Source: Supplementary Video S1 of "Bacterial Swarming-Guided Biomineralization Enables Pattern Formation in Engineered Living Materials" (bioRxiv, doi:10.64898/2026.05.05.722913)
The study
The authors spot Escherichia coli MG1655 (no genetic modification) on soft nutrient agar (0.5%) and let it spread at 37 °C. They vary calcium, phosphate source, inoculum and glucose, and ask how these affect swarming and mineral deposition.

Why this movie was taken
It accompanies the description of swarms on medium containing both calcium and phosphate, and looks closely at the swarm front. The medium is most likely nutrient broth agar with 10 mM CaCl2 and 10 mM NaH2PO4, but the video has no detailed caption, so the exact concentrations and age of the swarm are not certain. Imaging is phase contrast (Ph1) on an inverted Nikon Eclipse Ts2R, directly in 6-well plates. Single greyscale panel, no fluorescent marker or stain; grey levels do not by themselves identify cells or mineral. No clock or scale bar is visible in the supplied frames; frame interval, total duration and magnification are not stated. 151 frames, some of them repeats.

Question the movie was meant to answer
What is present at the front of a swarm growing with calcium and phosphate, and what, if anything, moves or changes there during the recording?

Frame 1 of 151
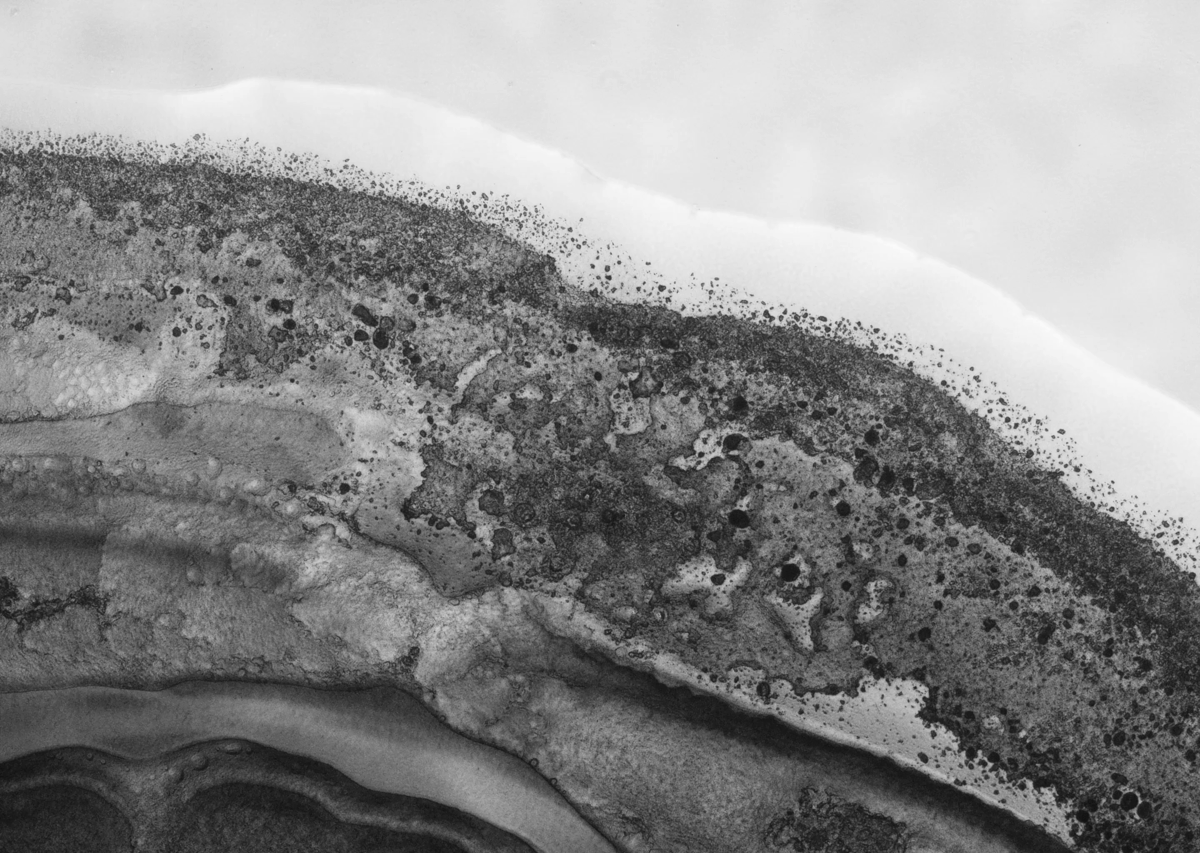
An E. coli swarm is a crowd of flagellated cells spreading together over soft agar in a thin film of liquid, drawn out of the gel and held by its surface tension at the rim. Cells feeding on the amino acids and peptides of nutrient broth generally release ammonia and raise the local pH, whereas fermenting glucose acidifies it. Where calcium and phosphate are both present, a rise in pH favours calcium phosphate precipitation, and cell surfaces or debris may help it nucleate. The experiment asks how such mineral relates to the advancing cells.

Here the swarm is already organised into zones. A smooth, gently lobed outer boundary, probably the edge of the liquid film, runs ahead of a clear strip without resolvable grains. Behind it, scattered small grains thicken into a dense granular belt, then give way to a patchy zone with larger, rounded dark bodies, and finally to thick, folded layers toward the colony interior. Larger bodies farther back would fit deposits that have grown or merged longer, but cell clusters could look similar in phase contrast. Individual bacteria are not resolved, and one frame cannot show whether the front is moving.

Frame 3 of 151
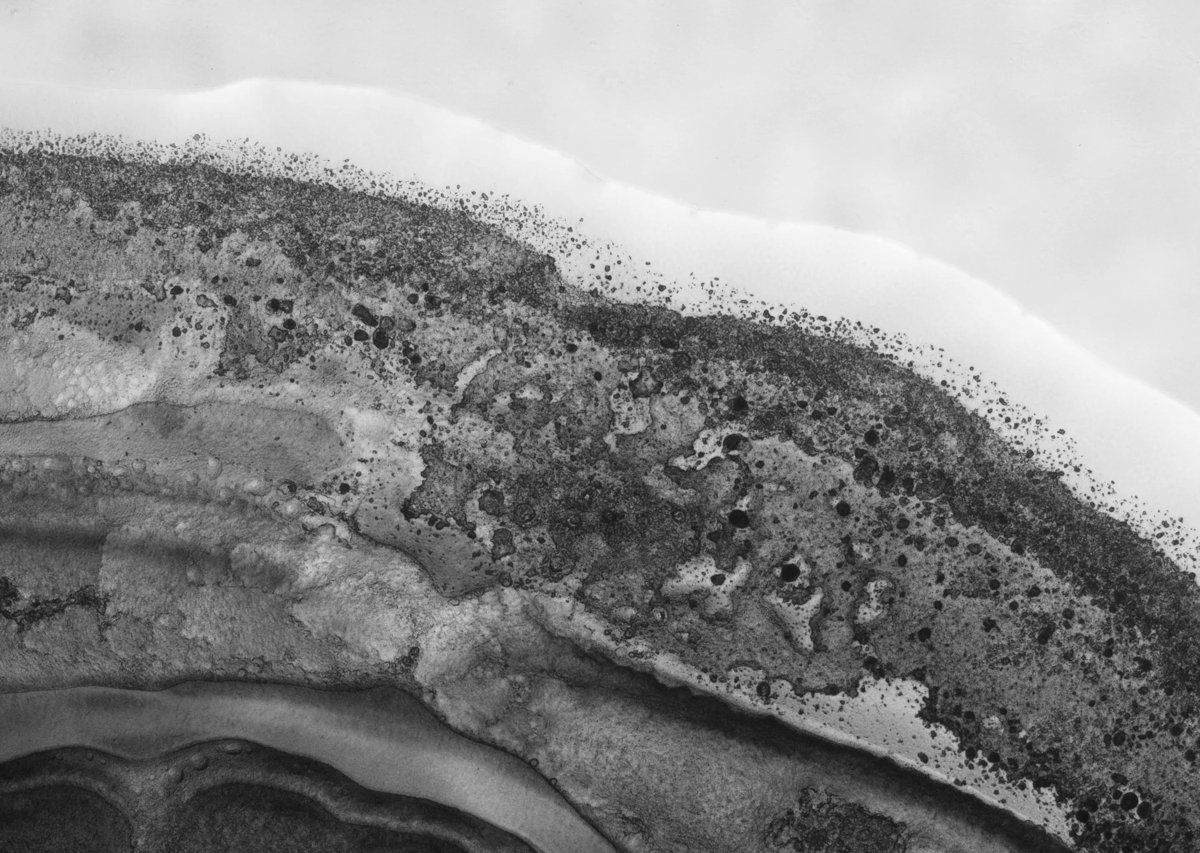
The swarm did not visibly change over these two frame steps. The film edge keeps the same lobes, and the scattered grains ahead of the granular belt, the larger dark bodies and the clear gaps around some of them all hold their outlines, with no shift large enough to see by eye.

This stillness says little about whether the grains are anchored, because one of the two steps only repeats the previous image and the true interval is unknown. Grains resting on the gel, grains held in sticky material and grains floating in a slowly stirred film would all look alike over so short a time. Swimming could also continue unseen between the grains, since single cells are not resolved, and growth or precipitation may simply be too slow to show here.

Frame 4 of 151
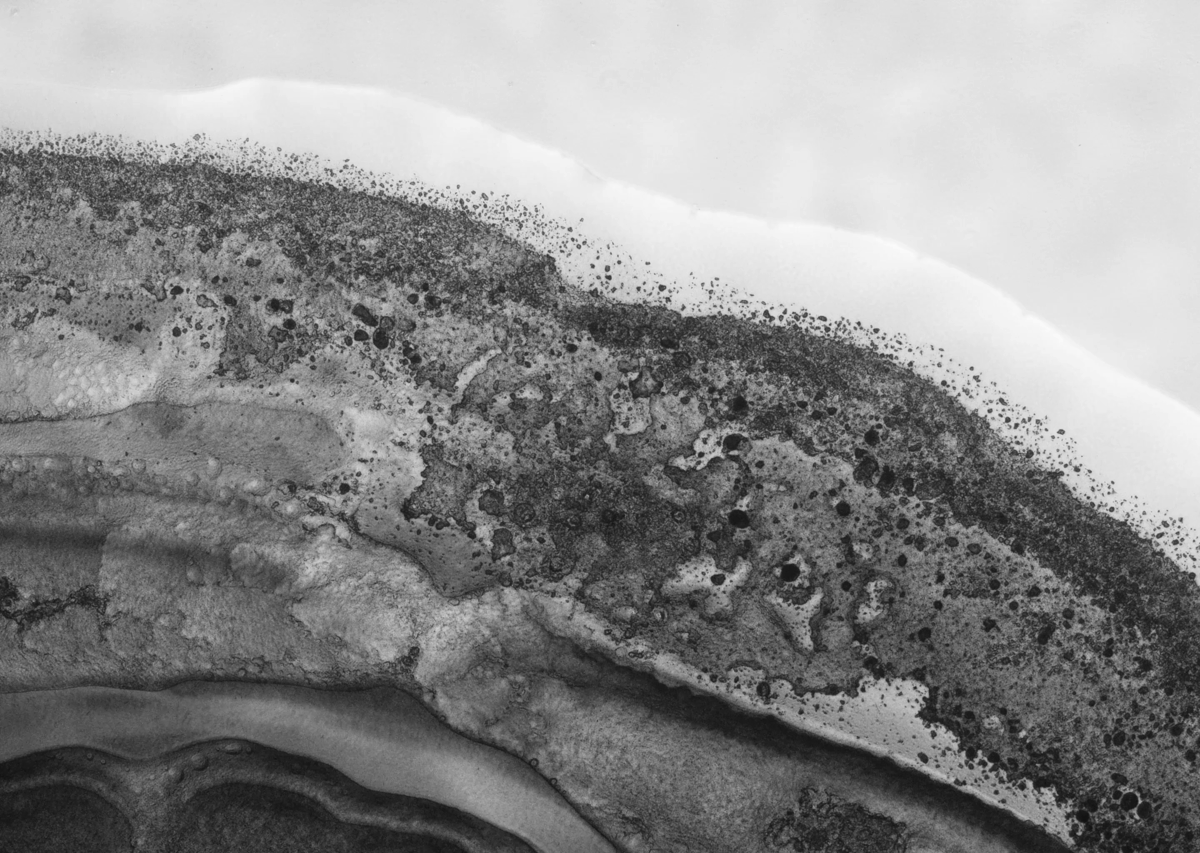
The swarm again shows no visible change over this single step. In the region behind the granular belt, the small grains, the cluster of large dark bodies, and the pale cobbled patch with the smooth tongue of material beside it all keep their positions and outlines. The scattered grains at the leading side have not advanced into the clear strip either.

The layers toward the colony interior are just as still, so this step gives no sign of the cell mass sliding or buckling as a sheet. That does not mean the cells are inactive: individual bacteria could be swimming below the resolution here, and growth or mineral deposition could be too slow to register. This is a fresh image rather than a repeat, but one step of unknown length is too short to tell anchored grains from slowly drifting ones, or mineral from cell clusters.

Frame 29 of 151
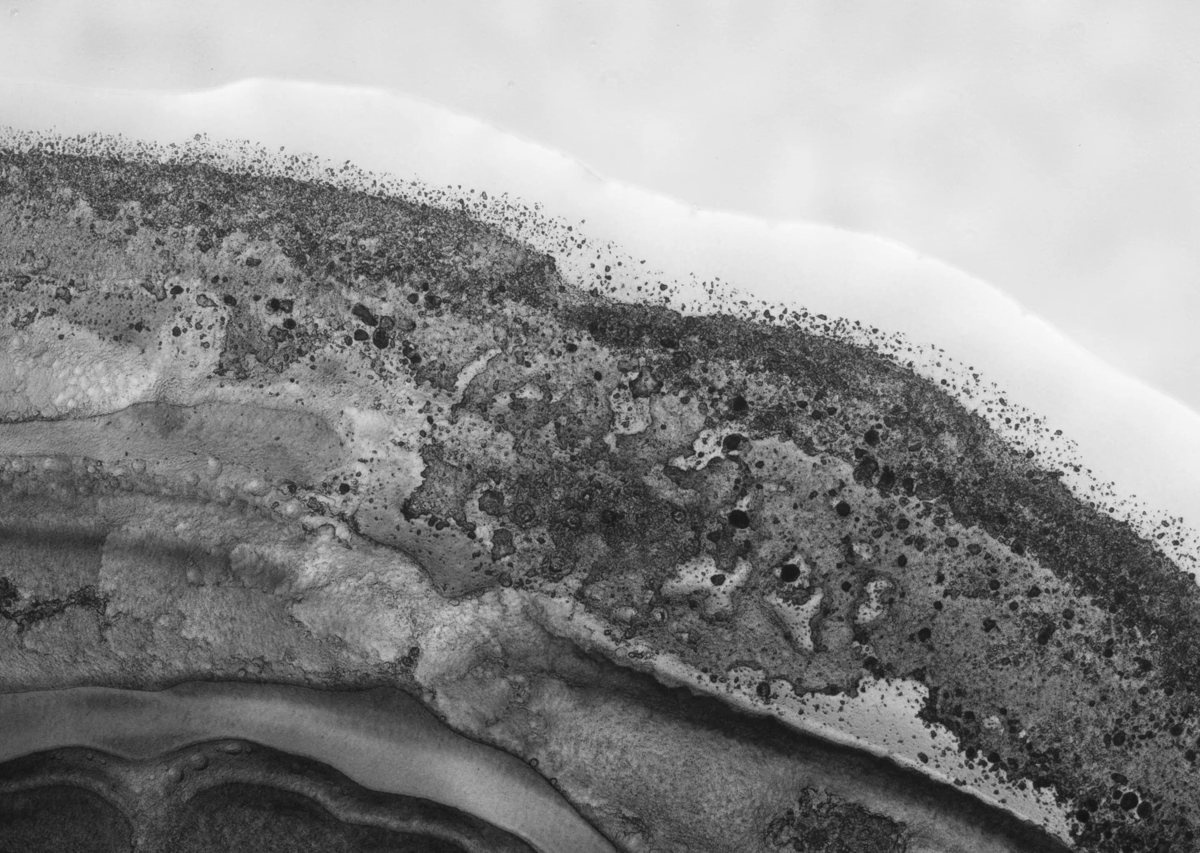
The grains scattered ahead of the belt are loose enough to move, while the swarm behind them stays put. Over these 25 frames the leading grains shift in different directions relative to one another: about a third move by more than a fifth of a small grain's width, which almost nothing deeper in the swarm does. At the outer fringe an elongated grain turns by about 25 degrees toward upright, and just outside the notch in the belt two rounded grains draw closer together. Turning and changes in spacing rule out simple drift of the sample, so these bodies are not fixed in the gel.

They probably sit in the shallow liquid behind the film edge, nudged by flow or by swimming cells too small to resolve here. Mineral particles and detached cell clusters would both behave this way. In another swarm, tiny tracers at the liquid surface beside the front also only wandered within small areas (cited in PMC6881698).

The film edge keeps its lobes, the granular belt shifts by less than a fifth of a grain's width, and the large dark bodies and pale gaps behind it keep their layout. No grain has been carried out across the clear strip, so this is local stirring without spreading.

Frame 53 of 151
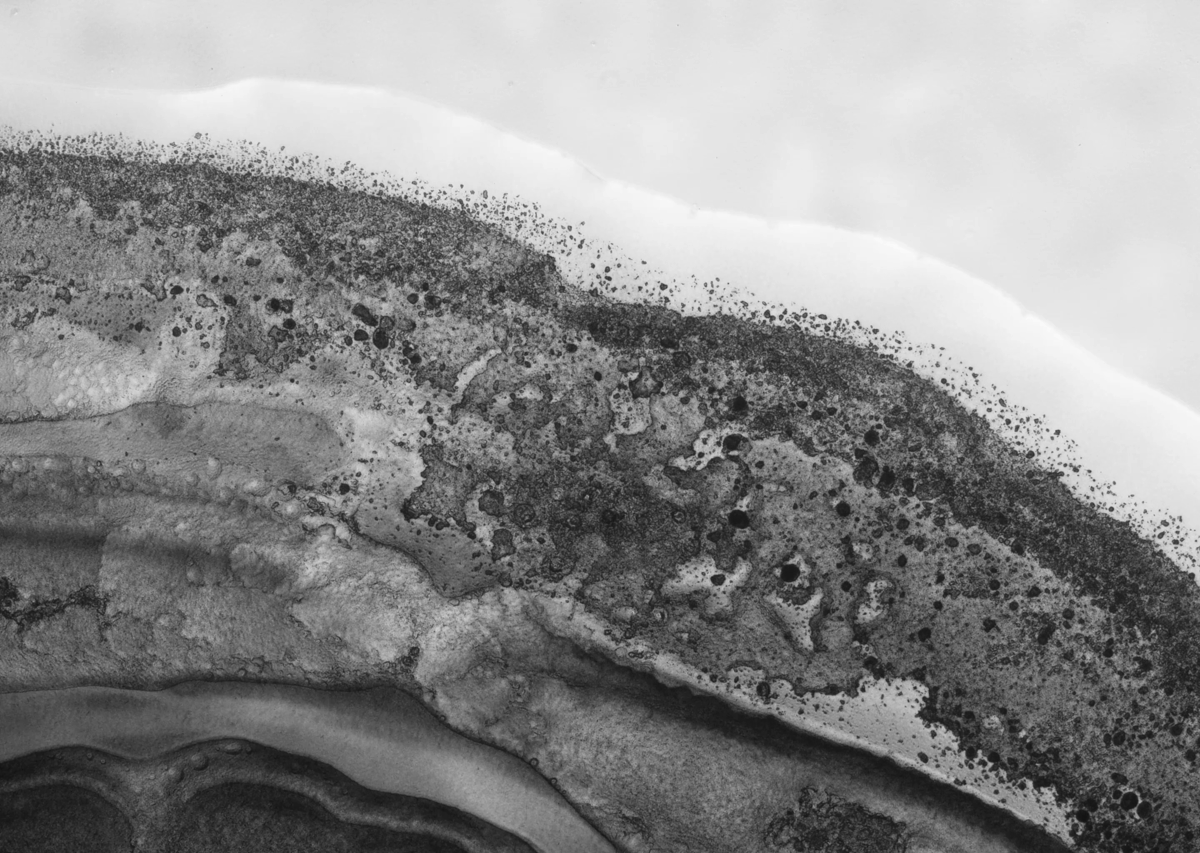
The leading grains keep wandering while the film edge, the belt and the patchy zone hold their layout. The elongated grain at the fringe turns a further 20 degrees or so and now stands nearly upright, and the two rounded grains by the notch have come into contact.

Neighbouring grains have tended to move together since the start: those within about two grain widths share roughly half of their motion, and the likeness fades over four to eight widths. Independent thermal jiggling would not give that. It fits small eddies in a liquid film, pushed by unseen swimming cells or by evaporation and surface tension, or grains tethered to their neighbours by sticky matrix.

Behind the leading fringe, the paired and clustered dark bodies and the smooth tongue beside the cobbled patch do not rearrange. Bodies there are probably embedded in dense material or resting on the gel, so mobility falls sharply at the outer rim of the belt. None of this separates mineral from compact cell clusters.

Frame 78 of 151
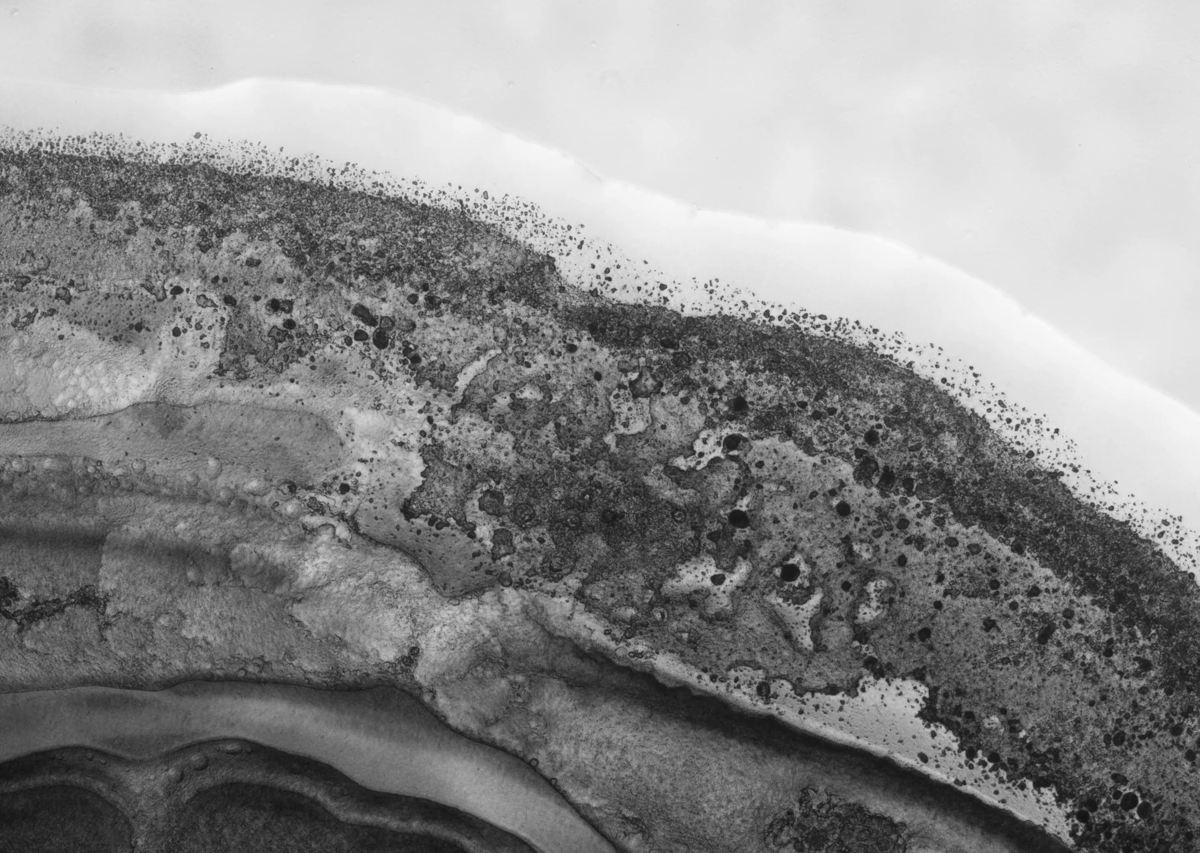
The swarm still does not spread, although its leading grains go on shifting relative to one another. About a quarter of them move by more than a fifth of a grain's width, and on average they slip slightly back toward the belt rather than outward. The two rounded grains by the notch stay in contact, while the elongated grain at the fringe changes its tilt only a little. A steady outward current would carry the grains toward the film edge, so the motion looks more like stirring back and forth.

The pale gaps in the patchy zone, by contrast, keep sharp, irregular borders without filling or widening. Freely flowing cell suspension would be expected to blur or close such gaps, so the surrounding material is probably cohesive, perhaps packed cells bound by matrix or mineral, or already immobile. A growing deposit could in principle clear a halo by using up nearby calcium and phosphate. That fits poorly as a general explanation here, because some gaps hold no large dark body, while many such bodies sit in dense material without a gap. Local thinning or tearing of the layer is another possibility. Whether individual cells still swim remains unresolved.

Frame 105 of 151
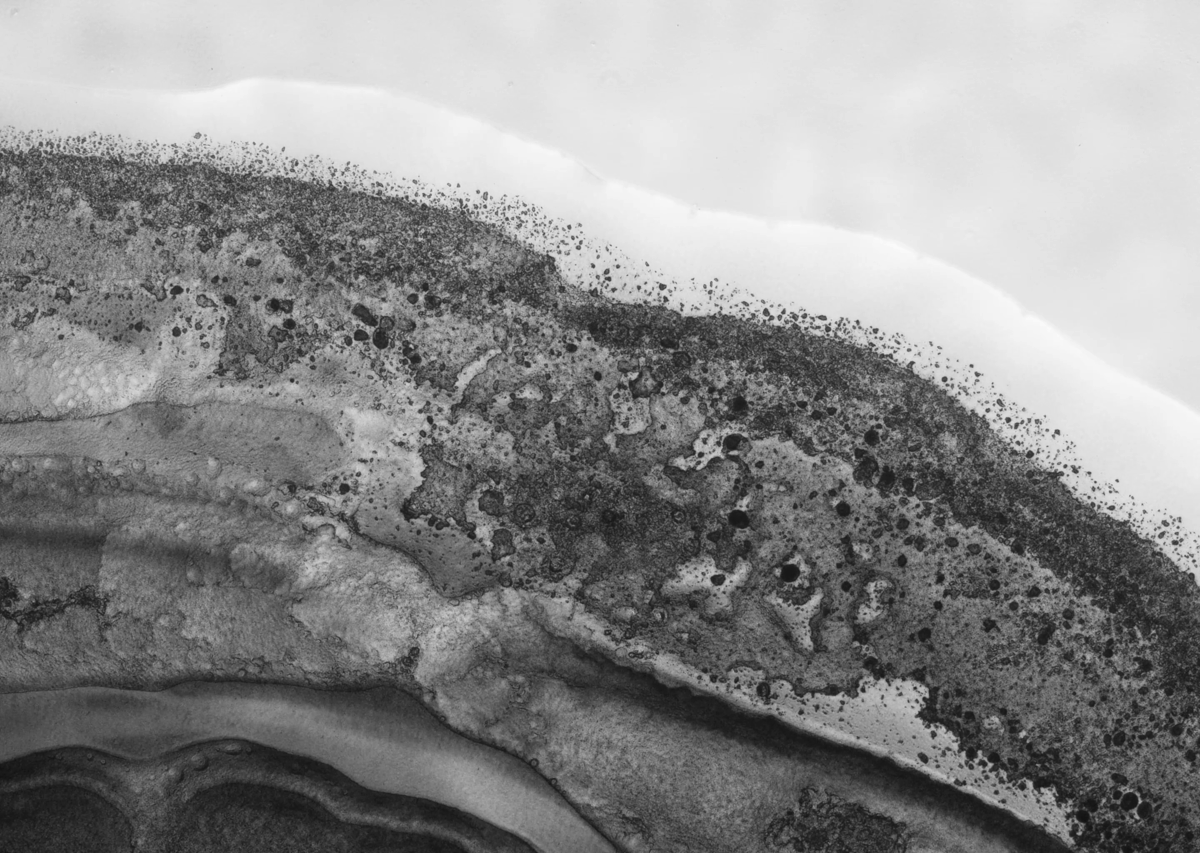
The liquid fringe and the consolidated swarm behave differently again over these 27 frames. About a third of the leading grains move by more than a fifth of a grain's width, and the elongated grain at the fringe tips by about 20 degrees. The film edge has not advanced, the belt shifts by less than a fifth of a grain's width, and no dark body behind it has visibly grown or merged, so any spreading or deposition is too slow to register here.

The small isolated grains within the pale gaps, including the large gap beside the dark fold, do not join in. They are about as isolated and as small as the leading grains, yet they stay as still as the colony interior. Size alone therefore does not explain why the leading grains move. The gap grains probably rest on or in the agar, or stick to a thin residual layer, whereas the leading grains have liquid or moving cells around them. Whether either set is mineral or cell clusters remains open.

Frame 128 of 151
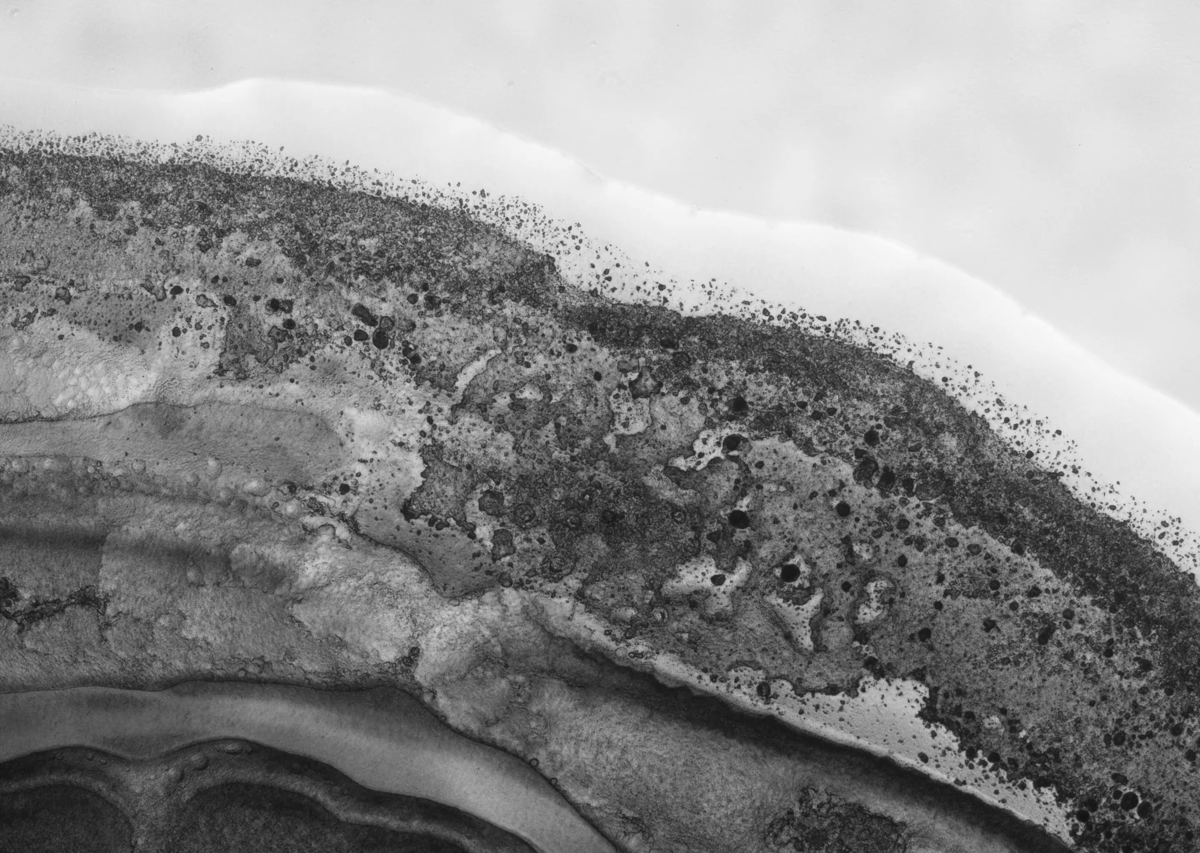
The leading grains keep rearranging over these 23 frames, and one contact now loosens: the two rounded grains by the notch, pressed together earlier, are parting. They had therefore met without fusing, which argues that touching grains here are not quickly cemented by mineral or matrix. The elongated grain at the fringe has moved outward and begun tilting back toward its starting angle, with a smaller grain coming up beside it.

Farther in, the large dark bodies and small grains around the pale gaps keep their places and sizes. The mid-grey material between the gaps also keeps its fine texture, so that texture is mostly a fixed structure rather than a crowd of swimming cells passing through. A liquid film pinned at the gap borders could still hold motile cells too small to resolve, but nothing here shows it. The front's architecture is stable, and growth and precipitation probably act over longer times than this recording covers.

